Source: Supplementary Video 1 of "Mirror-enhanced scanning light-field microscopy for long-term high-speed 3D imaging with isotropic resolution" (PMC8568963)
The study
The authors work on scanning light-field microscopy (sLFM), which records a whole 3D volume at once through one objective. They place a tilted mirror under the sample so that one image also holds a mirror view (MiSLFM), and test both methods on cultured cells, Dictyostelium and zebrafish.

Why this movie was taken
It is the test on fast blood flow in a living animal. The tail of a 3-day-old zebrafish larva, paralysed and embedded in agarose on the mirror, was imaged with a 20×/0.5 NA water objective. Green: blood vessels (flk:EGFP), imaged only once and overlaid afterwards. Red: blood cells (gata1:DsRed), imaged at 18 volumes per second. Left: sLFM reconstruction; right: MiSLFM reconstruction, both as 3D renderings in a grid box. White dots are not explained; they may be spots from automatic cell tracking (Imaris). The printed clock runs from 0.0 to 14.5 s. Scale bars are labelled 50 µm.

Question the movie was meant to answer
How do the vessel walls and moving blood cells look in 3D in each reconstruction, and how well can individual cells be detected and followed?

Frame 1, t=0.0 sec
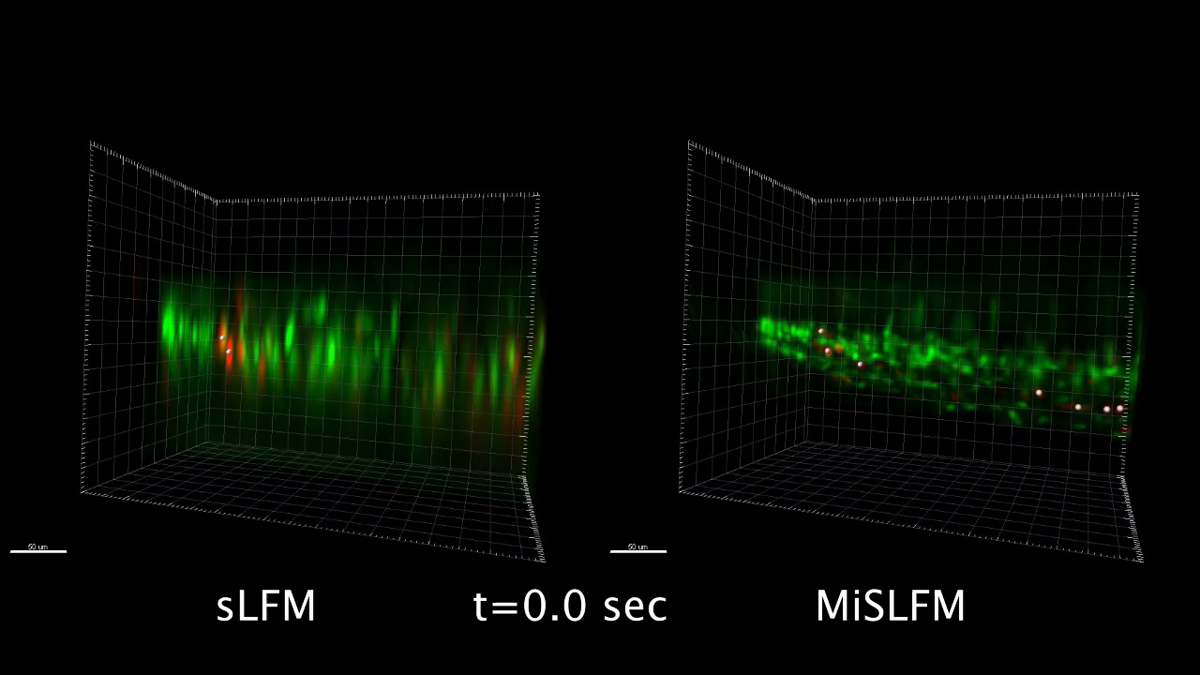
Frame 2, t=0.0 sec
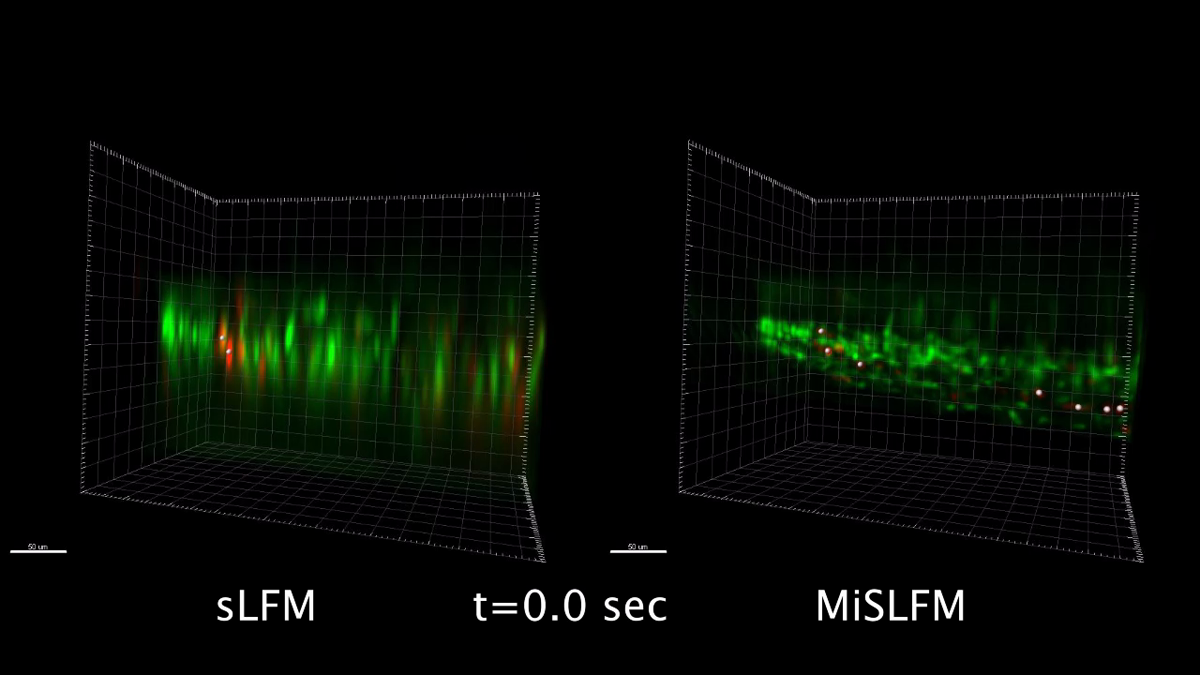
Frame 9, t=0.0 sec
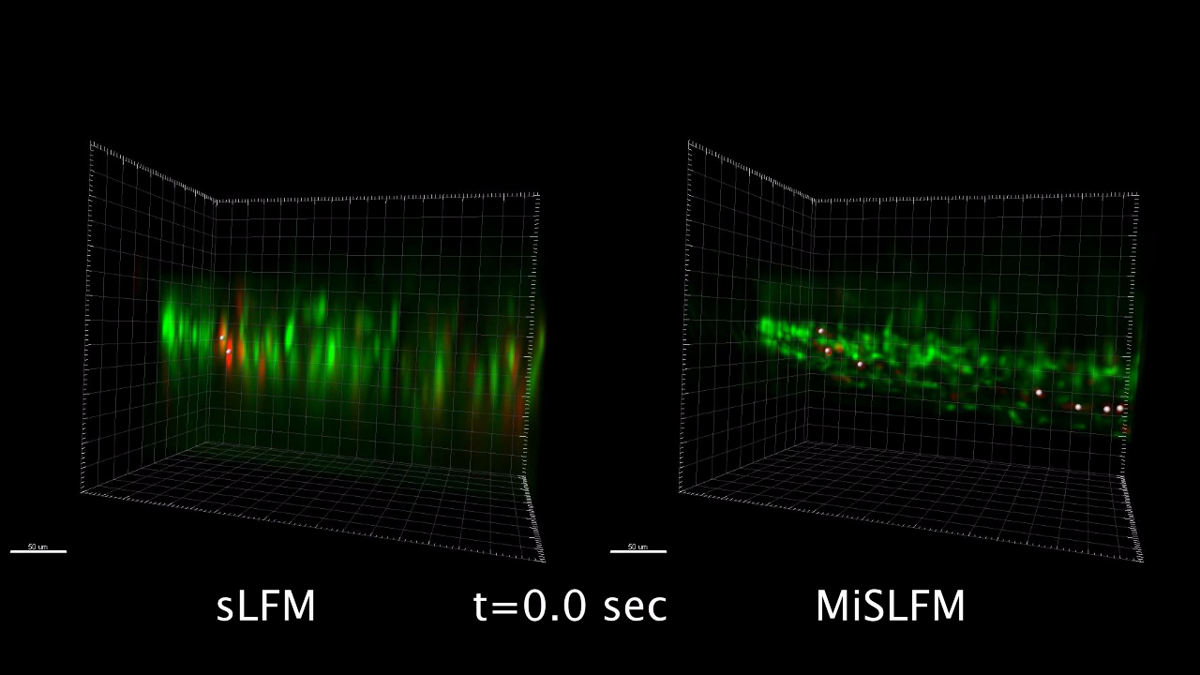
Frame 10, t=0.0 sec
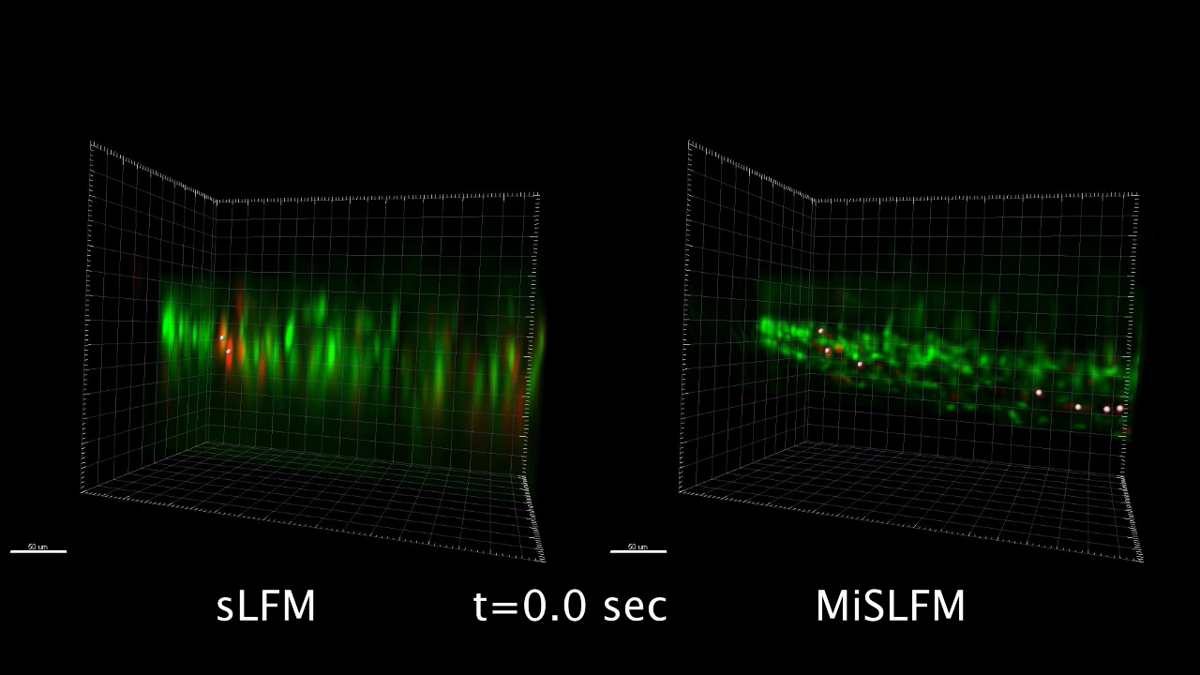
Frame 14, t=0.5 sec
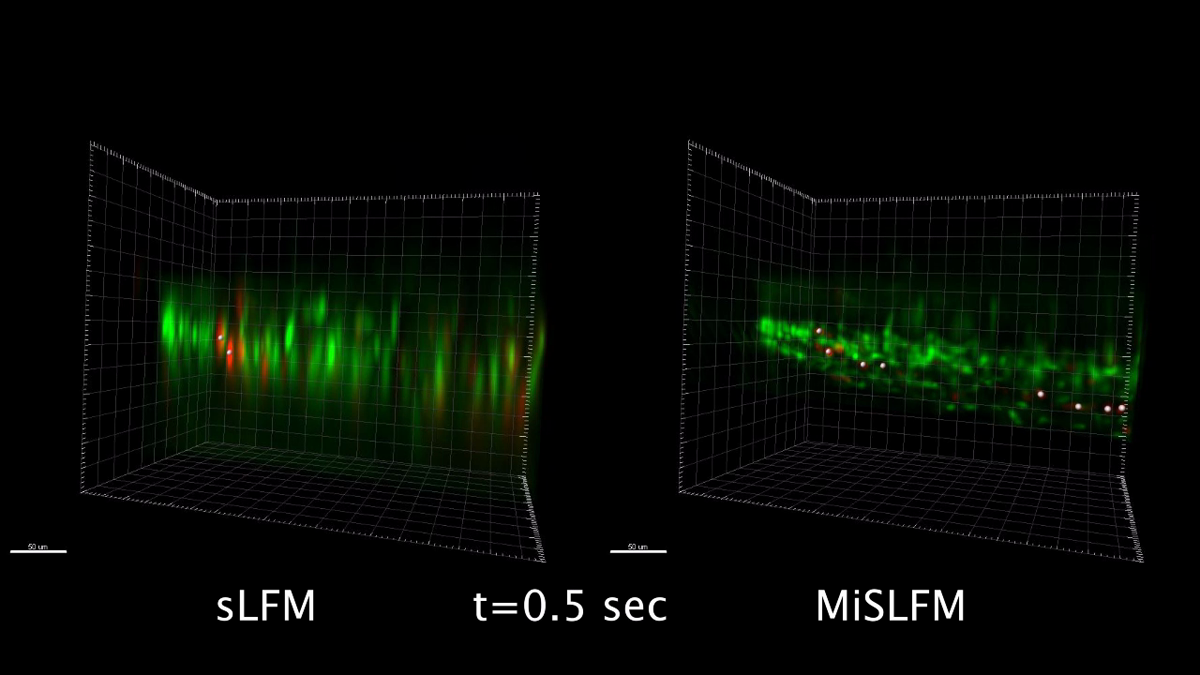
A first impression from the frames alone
Two blood cells in succession dwell at the same spot just upstream of a stationary DsRed patch. Seen: the second cell hardly moves from 0.0 to about 2.0 s, then jumps ahead (about 5 µm from 2.0 to 3.0 s) and settles to about 3 µm/s. The first cell, after rounding the bend, slows from about 2-2.5 µm/s at 5-7 s to about 1 µm/s as it reaches this same spot, and is still creeping there at 13.0-14.5 s. The notes treated these as separate events: a cell that starts late and a cell that creeps. Inference: this is a repeatable waiting place, perhaps a narrowing, a wall-adherent blood cell or a junction that cells must squeeze past before moving freely. The release looks faster than the later steady travel, which would fit passage through a constriction. A vessel running along the depth or line of sight at that point, or sLFM merging with the fixed patch, could imitate a stall.

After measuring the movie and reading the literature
Two blood cells slow, but never stop
In one larval zebrafish tail, two of three blood cells or bodies seen at one spot crept through it at about the same slow speed without stopping, the third went through faster, and the cause was not tested.

The claim is a repeatable waiting place just upstream of a fixed red patch. It needs cells to wait there, later cells to wait too, and true 3D speed to drop. The first two tests went against it and the third could not be run.

Counts: 0 of 3 bodies stop, 2 of 3 are slow. The second cell moves at 1.7-2.3 µm/s when it was said to hardly move. The first never falls below about 1.2 µm/s. A dim third body between them reaches the same pixels at 3.3 µm/s, where the other two do 1.8-1.9; the sLFM profile shows it moving on without a halt. It is faint, and in MiSLFM partly under a drawn track line after 4 s.

What holds up is narrower. The first cell at 12.5-14.5 s retraces, in projection, the second cell's positions at 0-2 s within 0.4-0.7 µm, covering 3.8 against 4.1 µm. The second cell then truly speeds up to 5 µm/s. Only one departure and one arrival are seen, never a whole passage. Other cells keep moving meanwhile, so this is not a pause of the whole circulation.

The patch is an unlikely cause: it lies 9.6 µm away in 3D, and the second cell is fastest when passing nearest it. Slowing is also not special to this spot. About 36 µm downstream, the second cell and another tracked cell both slow.

The viewing angle adds doubt. Motion along y barely shows, and the two cells' positions at about 1 s differ by 14.7 µm in y. The first cell's slow leg could be anywhere from 1.9 to 2.8 µm/s in 3D; the second cell's early slowness shrinks but probably remains.

I favour slow flow in a winding vessel with cell-to-cell differences and projection effects, at about 60%. Evidence against a purely geometric version: two other pairings show different speeds at the same place. Flow changing with time is the next candidate. Cause, lumen width and wall contact are untested, since the vessel channel was imaged once.

Supplementary Fig. 5 plots both cells' tracks to 4 s, kink included, without comment; the text passages read give no speeds. The nearest paper, PMC8318303, reports branch-dependent red-cell speed in the same kind of fish. Lingering at bifurcations is also described (PMC13351919, PMC11480766). What is left as new is a slow stretch in two cells of one fish, of low interest.

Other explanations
1. Narrowing, adherent cell or junction as a waiting place (about 12%).
FOR: two bright cells slow at one spot; B then speeds up to 5 µm/s.
AGAINST: 0 of 3 bodies stop; the dim one passes at about 3.3 µm/s in both panels; the spot is 9.6 µm from the patch and B is fastest when passing nearest it. The green channel was imaged once, so lumen width is untested. A dim, perhaps smaller, body might slip through a gap, so this is not excluded.

2. Flow in this lane changing with time (about 20%).
FOR: the dim body passes at 4-5.5 s, when B has left at about 3 µm/s and A is at 3.3-4 µm/s; the spot is slow at 0-1.5 s and at 12-14.5 s. C and B differ about twofold at the same place at different times.
AGAINST: overall A-B speed correlation -0.19; no lane-wide velocity record.

3. Reconstruction merging or marker overlay as the sole cause (about 5%).
FOR: B touches the patch at 2-3 s; white markers cover tracked cells until 4 s.
AGAINST: A's slow phase is free of white markers, and both panels agree.

4. Frame duplication (excluded): positions advance at each 0.5-s step.

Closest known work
Nearest: PMC8318303 (opened): same reporter pair (flk1:EGFP; gata1:DsRed), caudal vein. One branch of a loop narrows and red-cell speed diverges between branches during pruning. Same: local speed differences tied to branch geometry. Differs: per branch over hours, with diameters measured. Left as new here: only an untested per-cell slow stretch in two cells.

PMC13351919 and PMC11480766 (both opened): red cells linger at bifurcation apexes, in vivo and in a microfluidic network. Same: brief slowing at one place. Differs: lingering cells approach a known apex at almost zero speed (PMC11480766); here speed stays above 1 µm/s and no bifurcation is shown.

PMC10706262 (opened): pillars and meshes in the caudal vein plexus; plausible obstacles, no matching single-cell speed record in the passages read.

PMC5054008 (opened): model of red cells moving around pillars in the same plexus; simulation.

PMC1955438 (opened): laser line-scan blood velocity, dorsal aorta; no comparable result in the passages read.

PMC8568963 (opened): the source; see above.

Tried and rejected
- Frame repeats: 30 distinct points, cells advance at each.
- Global stall: other cells move while each is slow; A-B correlation -0.19.
- sLFM merging as sole cause: MiSLFM gives the same pattern.
- Third passage as support: came out against, in both panels.
- My own first reading, that fixed geometry sets equal speed at equal place: B against C and the dim body contradict it.
- Constant 3D speed through viewing angle: possible for A's slow leg, not shown for B. Placing Fig. 5 at 0 s instead of 1 s fits slightly worse and changes the y scale (1.2 against 0.55 px per µm), so this correction is uncertain.
- Cannot be run: full 3D speed, longer recording, lumen diameter.
- Failed scripts: checks.

